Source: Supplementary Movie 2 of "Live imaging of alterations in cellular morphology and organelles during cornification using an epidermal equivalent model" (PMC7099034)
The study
The authors grow a living, multilayered epidermis from normal human keratinocytes at the air-medium interface and film it in three dimensions with a two-photon microscope, to follow cell shape and organelles while granular cells of the uppermost living layer turn into corneocytes (cornification).

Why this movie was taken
It is part of the basic description of cornification in the normal model, with no knockdown. CellTracker Green (green) shows cell shape and Hoechst 33258 (blue) shows nuclei (DNA). The upper panel appears to be an optical section in the plane of the tissue, the lower panel a vertical section through the same volume, with the outer surface apparently at the top. Stacks (0.6 µm z-steps) were taken every 3 min; the printed clock runs from 0 to 93 min. The scale bar is unlabelled; it is probably 10 µm, as in the matching figure.

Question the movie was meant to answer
Do the shape, thickness and brightness of a granular cell and its nucleus change during cornification, and if so how and when?

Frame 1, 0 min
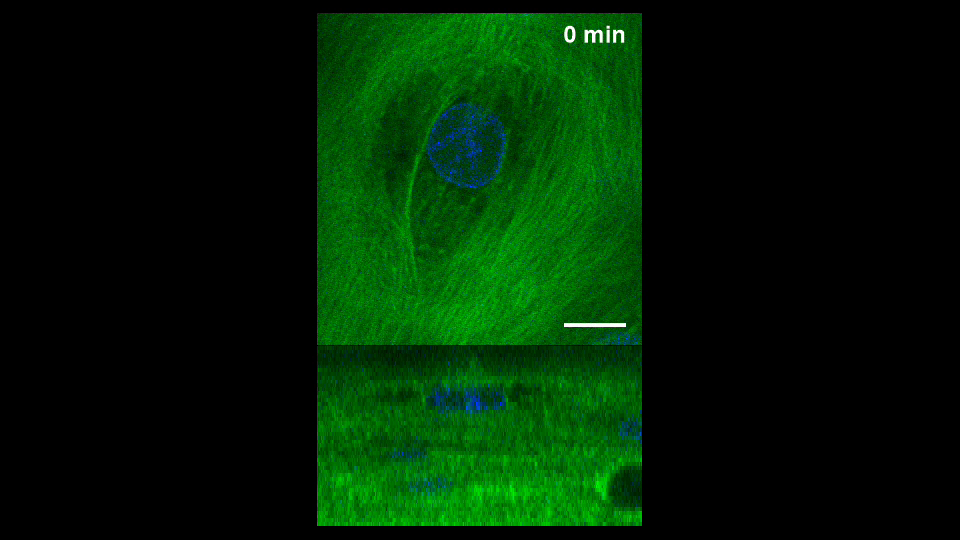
This is a human epidermal equivalent: keratinocytes stacked in layers that flatten and differentiate as they move toward the air. The uppermost living cells, the granular cells, normally finish by cornifying. From other work, they break down their nucleus and organelles, pack their keratin, cross-link a protein envelope beneath the membrane and lose water, becoming the dead, flat corneocytes of the barrier. The movie asks when cell and nuclear shape, thickness and brightness change during that switch, and in what order.

At the start, the granular cell in view still has an intact nucleus. Hoechst shows DNA as a smooth-edged disc with a rim along the nuclear envelope and clumps inside, and nothing suggests condensation or breakdown. The nucleus is roughly 13 µm wide but only about 3.5 µm thick if the bar is 10 µm, which the 0.6 µm depth steps support, so the cell has already flattened. CellTracker, which is retained mainly by reacting with thiols, reveals sweeping fibres through the cytoplasm, probably keratin bundles, around a dye-poor zone beside the nucleus. The bright curved strand there could be a thicker bundle or a membrane fold. Fainter nuclei mark living cells below, while the dim layer above is probably already cornified. The cell therefore looks differentiated but not yet cornified.

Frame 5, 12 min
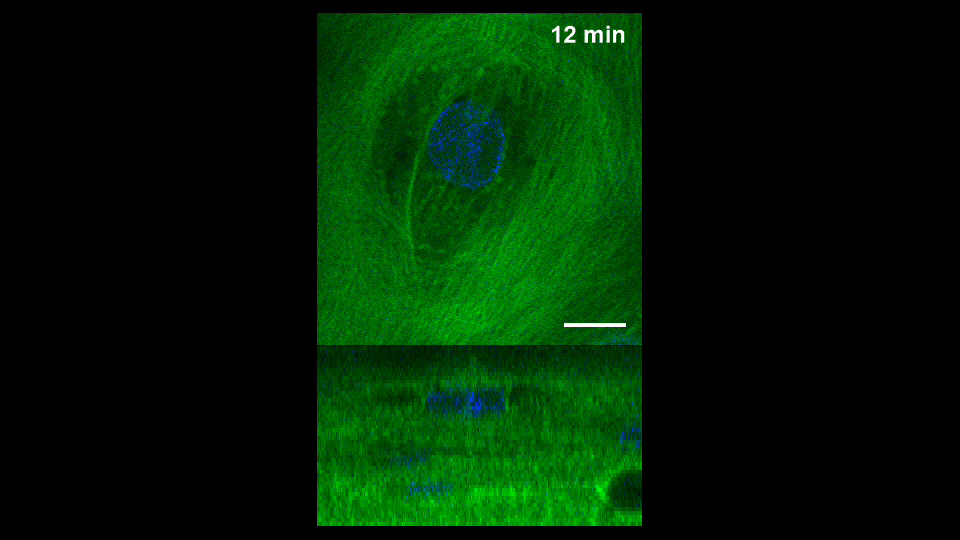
The granular cell has not visibly begun to cornify. Over these 12 minutes its nucleus keeps the same width, smooth outline, Hoechst rim and internal clumps, so the envelope still appears intact and the chromatin has neither condensed nor dispersed. The nucleus is no thinner in the vertical section either. It sits slightly deeper, but the neighbouring nuclei and the dark round body below shift with it, so the whole tissue moved relative to the focus and this cell did not collapse.

The cytoplasm is also stable: the fibres keep their sweep, the curved strand stays in place, and the dye-poor zone still flanks the nucleus at its own level. Small bright spots at the edge of that zone look a little clearer, which the change in focal level could explain. This stretch therefore serves as a baseline for a flattened, still nucleated cell. Any molecular preparation for cornification, such as protease activation or calcium changes, would be invisible to these two dyes.

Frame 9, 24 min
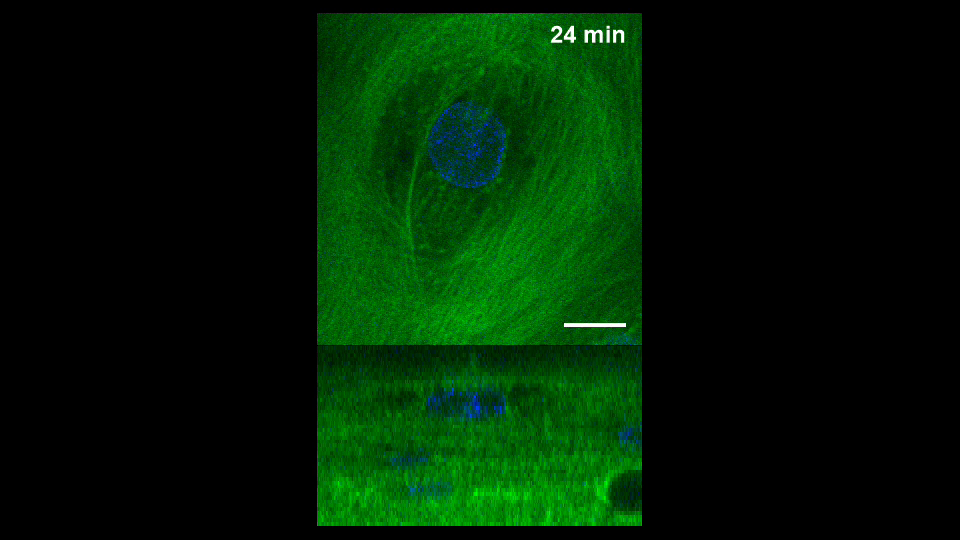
The granular cell is still holding its pre-cornification state, now for 24 minutes. Its nucleus keeps the same width and smooth outline and is no thinner in the vertical section, so the envelope probably remains intact and there is no sign of water loss or collapse. Hoechst looks somewhat more even across the nuclear disc, but a bright central clump persists in the vertical section and the pattern varies between time points, so a slightly different optical level explains this better than chromatin dispersal.

The CellTracker-poor zone still flanks the nucleus, and the fibres and curved strand hold their arrangement, which suggests that the probable keratin network is not being visibly compacted yet. If this cell does cornify within the movie, its shape change does not begin as a slow, steady thinning from the start. Whether it is already committed cannot be judged from these dyes.

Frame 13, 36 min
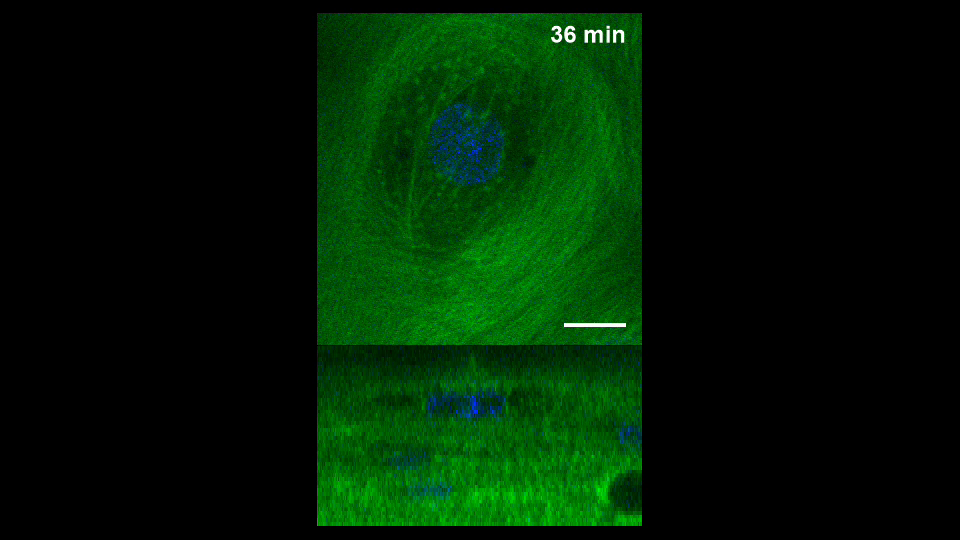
The granular cell still has not visibly begun to cornify at 36 minutes. Its nucleus keeps its full width in the vertical section, and any thinning is no more than about one z-step, too small to count as collapse. The central Hoechst clump persists there, so chromatin remains compartmentalised rather than dispersed.

In the plane view the nucleus loses its clear rim and looks slightly smaller, but this happens abruptly between 30 and 33 minutes. The nucleus at the field's edge fades at the same time and the whole tissue sits slightly deeper, so the section now probably cuts near the nucleus's upper face rather than through a dissolving envelope.

That higher level shows more of the cell's organisation: fibres, probably keratin bundles, curve around the CellTracker-poor zone, and small dye-rich spots are scattered within it. The spots could be vesicles or thiol-rich protein granules; these dyes cannot distinguish them. Because the spots were already visible earlier, they need not mark a new step.

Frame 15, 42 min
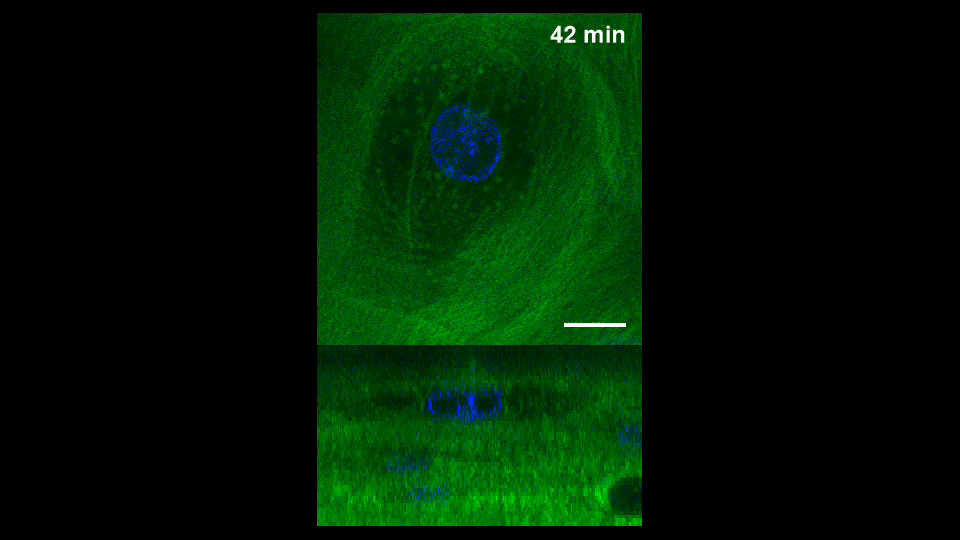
The granular cell now leaves its stable phase: it begins to lose CellTracker signal and to thicken. Between 36 and 42 minutes the signal in its cytoplasm falls by about a quarter, most of it by 39 minutes, in both the plane view and the vertical section. A neighbouring cell in the same plane and the cells below scarcely dim, so this is not a focus shift or bleaching. Until 36 minutes this cell and its neighbour had faded only slowly and together. Dilution by water entry, leakage or quenching by a pH drop could each explain the change.

The nucleus grows from about 4 to 5 µm tall and begins to narrow, to just over 12 µm across. The deeper nuclei and dark round body shift down by about one z-step while the top of this nucleus stays level, which fits slight swelling of the cell, although each of these shifts is near the resolution limit.

Hoechst again marks a nuclear rim and a central clump, separated by emptier nucleoplasm, which supports reading the earlier loss of the rim as a change of optical level rather than envelope breakdown. The contrast also rises in the vertical section while the deeper nuclei do not brighten, so some chromatin redistribution toward the envelope is possible. The fibres and curved strand keep their layout but fade with the cytoplasm.

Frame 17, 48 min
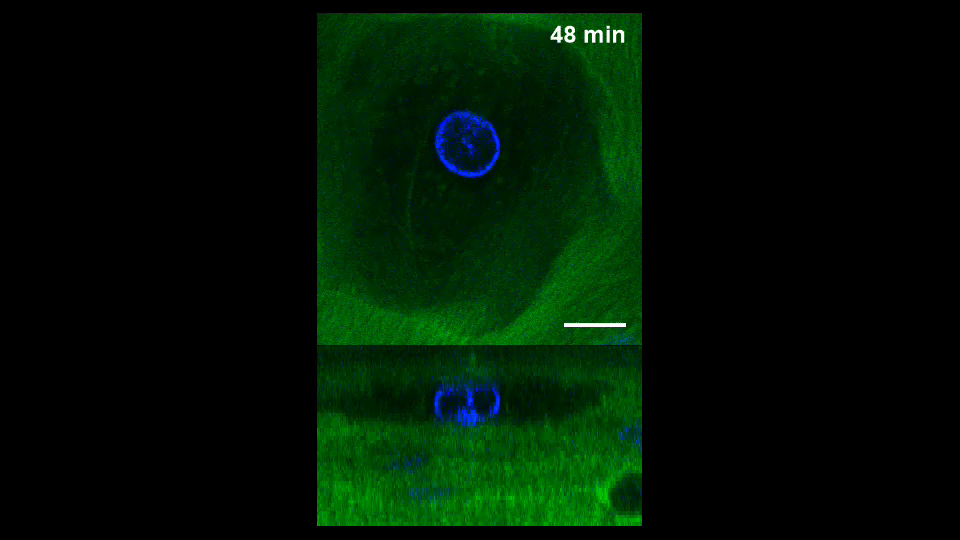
The granular cell's transition accelerates. CellTracker signal, already falling, drops by almost half again between 42 and 48 minutes and fastest after 45, until nearly the whole cytoplasm is dark and a polygonal outline stands out against brighter neighbours. A neighbour in the same plane does not dim and the cells below lose only about a tenth, so this is not simply a focus shift or bleaching. Leakage through a permeabilised membrane, dilution by swelling or acidification quenching this fluorescein-type dye could all explain it. In mouse granular cells the cytoplasm acidifies abruptly after about an hour of raised calcium [PMC10744242], and isolated granular cells gain free water before their membrane breaks down [PMC9102150].

Hoechst concentrates into a bright, continuous nuclear rim while the central clump persists, suggesting that chromatin is condensing against an envelope that still holds its shape. The summed signal in the vertical section also rises by well over half since 42 minutes, more than narrowing alone would give, so more dye is probably reaching or binding the DNA.

The nucleus narrows from about 12 to 11 µm, mostly by 45 minutes, and grows from about 5 to 6 µm tall, so it is rounding up rather than simply shrinking. The dye-poor cell profile deepens around it, extending the earlier thickening. Swelling or relaxed cytoskeletal compression is likely. In this cell, visible cornification thus begins with dye loss and thickening, before flattening or DNA loss.

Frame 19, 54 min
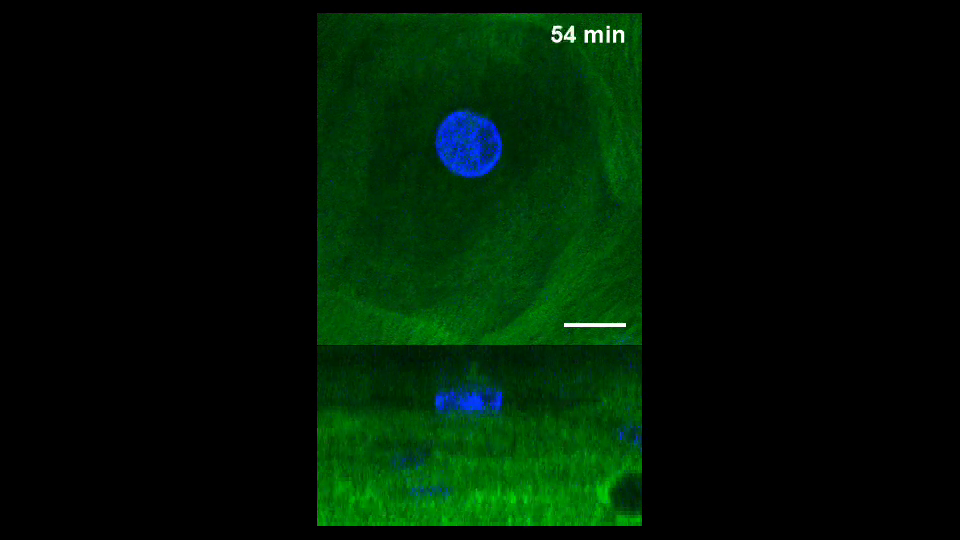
The granular cell reverses its thickening and collapses vertically. Its nucleus flattens steadily, from about 6 µm tall at 48 minutes to 4.5 µm at 51 and just over 3 µm at 54, yet it stays about 11 µm wide. The cell itself follows slightly later: its deep CellTracker-poor profile is still present at 51 minutes and shrinks to a thin band by 54, when the living tissue just beneath rises by about 2 µm on one side of the nucleus into the vacated space. Squashing at constant volume would have widened the nucleus, so both cell and nucleus are probably losing water, perhaps while the cytoskeleton contracts or proteins compact.

Hoechst now fills most of the flattened nucleus in both views, leaving one paler pocket. At 51 minutes the plane view already looked filled while the vertical section was still hollow, because the section then grazed the nucleus's upper face. By 54 minutes, collapse has probably brought the chromatin-lined upper and lower faces together. The summed Hoechst signal in the vertical section barely changes, so this is the same DNA packed into less depth, still within a sharp outline.

CellTracker partly recovers in the plane of the cell, and the curved strand disappears. Concentration by water loss could contribute, but so could signal from adjacent layers now that the cell is thinner.

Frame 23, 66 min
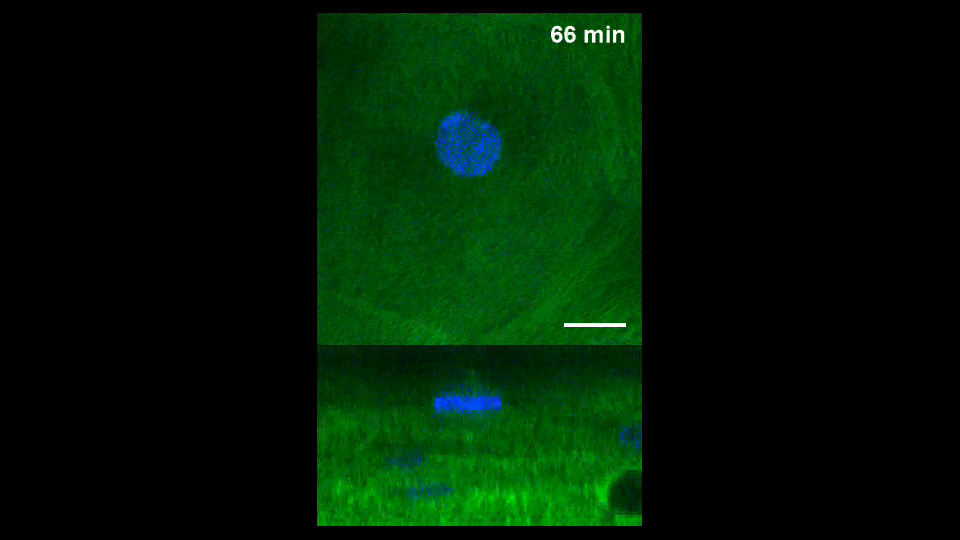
The granular cell finishes its collapse quickly and then settles. By 57 minutes its nucleus has lost the pale pocket and the distinct Hoechst rim. After that it thins only slightly, to about 2–3 µm, which is close to what the optics can resolve. Its width stays at 10–11 µm and the deeper nuclei hold their level, so continued water loss and vertical compaction fit better than spreading or tissue drift. One edge becomes slightly indented, probably as the envelope slackens or the surroundings press on it.

DNA is still clearly present as a dense plate in the vertical section, and its summed Hoechst signal there is unchanged, so flattening precedes any bulk DNA removal. Hoechst dims modestly in the plane view because the section grazes the top of the thinned nucleus.

In the plane view CellTracker recovers by 57 minutes and then stays level, evening out across the cell, but without the earlier sweep of fibres. In the vertical section the depth just above the nucleus, once filled by bright fibrous cytoplasm, is now almost as dim as the surface layer. The cell has thus come to look like part of the dim, probably cornified layer. The plane-view recovery could come from adjacent living tissue or from concentration of the remaining dye, so it does not show that the cell recovered.

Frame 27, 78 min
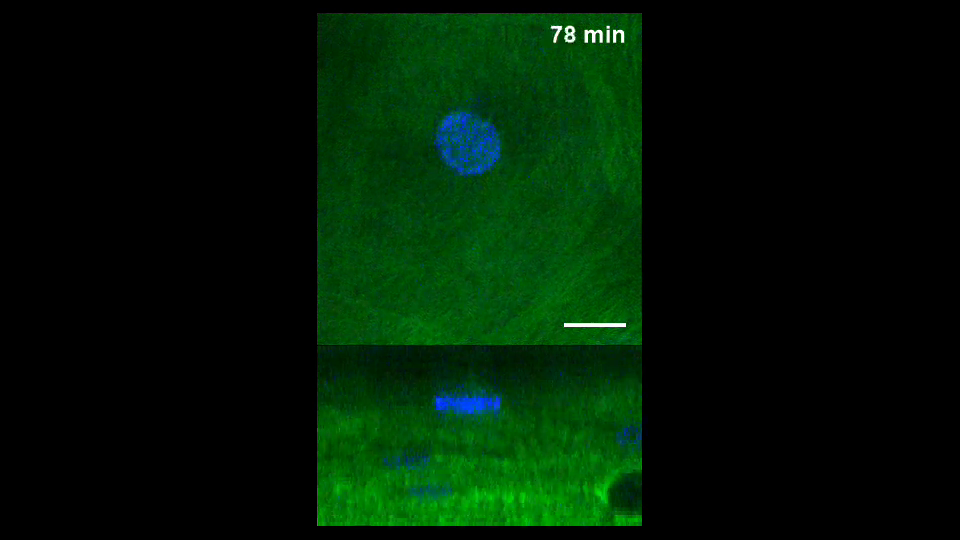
The cell's shape has reached a plateau, but its nucleus probably starts to leak. From about 69–72 minutes a faint Hoechst haze appears outside the nuclear outline, next to the indentation, and persists to 78 minutes. It was absent there from 57 to 66 minutes, and most of the nucleus's border stays clean, so simple blur around a bright object does not explain it. DNA probably escapes through a local breach in the envelope, perhaps where the collapse creased it; other Hoechst-binding material in the cytoplasm cannot be excluded. A study companion movie that shows only Hoechst in what appears to be the same nucleus, on the same clock, has the haze growing steadily on this side.

The nucleus otherwise persists as a thin, DNA-filled plate. It stays about 2–3 µm thick and narrows by only a few tenths of a micrometre, so most of the visible water loss and compaction is probably over. Its summed Hoechst signal in the vertical section hardly changes, so the escaping fraction is small. The brightening in the plane view by 69–72 minutes and the later fading follow small shifts in tissue depth, as the section grazes the thin nucleus at varying levels.

Flattening and DNA removal therefore look like separate steps, and nuclear content starts to escape only 12–15 minutes after the collapse. CellTracker shows no second drop.

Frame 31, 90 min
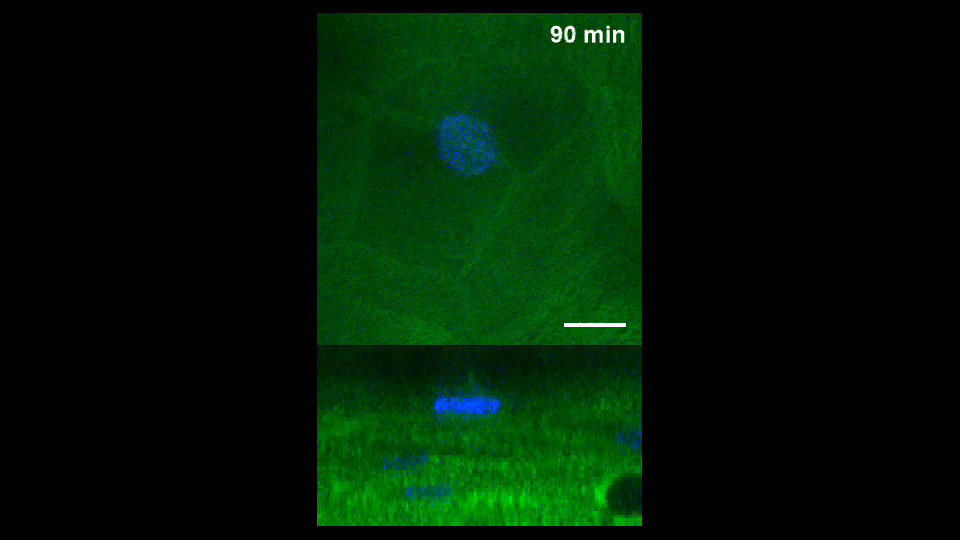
The leak beside the nucleus grows while the rest of the cell stays in its post-collapse plateau. The Hoechst haze at the indentation is stronger than at 78 minutes, and fainter signal now appears along an adjacent part of the border. In the vertical section a weak wisp extends from one end of the plate at the plate's own depth, so the material is probably spreading sideways inside the flattened cell. The Hoechst-only companion movie shows the same steady growth on this side of the nucleus. DNA escaping through a failing envelope is the likeliest explanation. Cut DNA would move more easily than intact chromatin, but cutting is not reported here.

Most of the DNA stays in place. The nucleus remains a bright, unbroken plate of about 2–3 µm by 10–11 µm with undiminished signal in the vertical section, more than half an hour after the abrupt flattening. In the plane view Hoechst peaks at 84 minutes and then fades, because the nucleus and the deeper nuclei sit slightly lower and the section grazes the plate's upper face. Faint, straight CellTracker lines emerge with this fading, one passing right beside the nucleus; they are probably borders of overlying flattened cells.

Nuclear collapse is thus followed by slow leakage rather than prompt clearance. In mice, removing DNA during cornification needs the nucleases DNase1L2 and DNase2 [PMC5527052].

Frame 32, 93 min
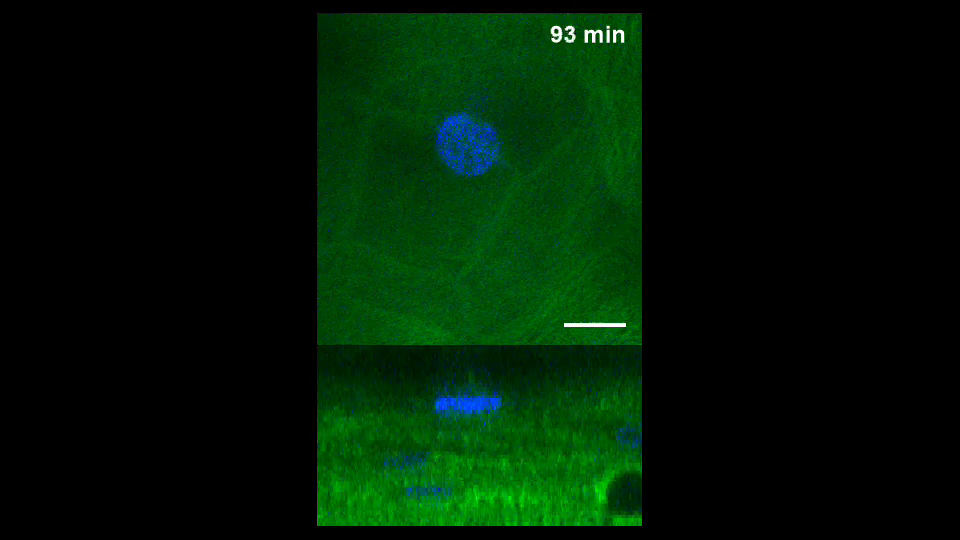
The collapsed cell ends the movie holding most of its DNA but leaking some of it. The Hoechst haze beside the indentation remains, reaching a few micrometres beyond the nuclear outline, with a weaker patch along the adjacent border. It has grown since about 69 minutes on this side only and persists through changes in optical level, so escape of DNA through a local breach in the envelope is the best reading, though the envelope itself is not labelled.

Hoechst brightens again in the plane view and the nucleus regains a sharp, indented outline, while the deeper nuclei and dark round body rise by up to one z-step. This reversal supports reading the 90-minute fading as a change of optical level, since degraded DNA would not recover in 3 minutes. The plate keeps its width and thickness.

In this cell, then, a stable phase of about 36 minutes gives way to CellTracker loss, thickening and nuclear rounding up to 48 minutes, then to rapid flattening by 57 minutes, probably through water loss. Nuclear leakage becomes visible 12–15 minutes later. Most DNA remains 36 minutes after the collapse. The cell has cornified in shape and its nucleus has begun to fail, but nuclear clearance, known from other work, is not reached.

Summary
Granular cells, the uppermost living keratinocytes, normally become flat, dead corneocytes that form the skin barrier. The cell followed here does this as a switch lasting about 20 minutes, not a gradual decline. For about 36 minutes it keeps its fibrous cytoplasm, probably keratin bundles, and a flat nucleus about 13 µm wide and 3.5–4 µm thick. Between 36 and 39 minutes it begins to lose CellTracker signal while a neighbour does not, and the loss is fastest from 45 to 48 minutes. Meanwhile the cell thickens, and its nucleus narrows to about 11 µm and rounds up to about 6 µm tall with DNA concentrated at the rim. Water entry, acidification, membrane leakage or release of cytoskeletal tension could contribute. From 48 to 57 minutes nucleus and cell collapse vertically. The nucleus does not widen, which suggests water loss, although contraction or protein compaction may help. The nucleus then persists as a DNA-filled plate about 2–3 µm thick until 93 minutes. From about 69 minutes a Hoechst haze grows beside its indented edge, probably DNA leaking out. Most DNA is still retained at the end.

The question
Largely answered for this cell. Shape, thickness and brightness all change, in a clear order. Frames from 0 to 36 minutes show the stable phase. Those at 39–48 minutes show CellTracker loss, thickening, and a narrower, taller nucleus with a bright Hoechst rim. Those at 51–57 minutes show flattening, and those from 69 to 93 minutes show the retained plate with a growing haze. Timing is clear to within a few minutes. The CellTracker loss is specific to this cell, because a neighbour in the same plane stays steady. Hoechst rises by more than half in the vertical section as the cell thickens and then stays high; later flicker in the plane view comes from optical level. The CellTracker recovery is less certain, because adjacent layers may supply it. The movie cannot establish causes or the time of complete DNA removal, and it follows a single cell.

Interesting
1. At 48 minutes DNA lines the nuclear envelope, while a central clump spans the nucleus vertically. Chromatin may be condensing around a nucleolus or an envelope fold. The pattern is clear; its cause is uncertain. Labelled histone, lamin and nucleolar proteins could distinguish these options.

2. CellTracker loss stops at a polygonal border, and the visible neighbours do not follow during the movie. The switch is probably triggered cell by cell, with moderate confidence because the field is small. Wide-field calcium and pH imaging, or local calcium uncaging, could test for spread between cells.

3. The CellTracker signal later recovers in the plane view as the cell thins. If the signal is its own, reversible dilution or quenching fits better than leakage; adjacent layers could instead supply it, so confidence is low. Mosaic labelling of single cells with a pH-insensitive protein, plus a pH sensor and a membrane-impermeant dye, could separate these explanations.

4. The Hoechst haze starts at the nuclear indentation 12–15 minutes after the collapse and spreads from there. The haze is clear; that it is DNA passing through a local tear is likely but not shown. Labelled lamin and a nuclear fluorescent protein, with nuclease knockdown, could tell whether the envelope tears first or DNA must be cut first.

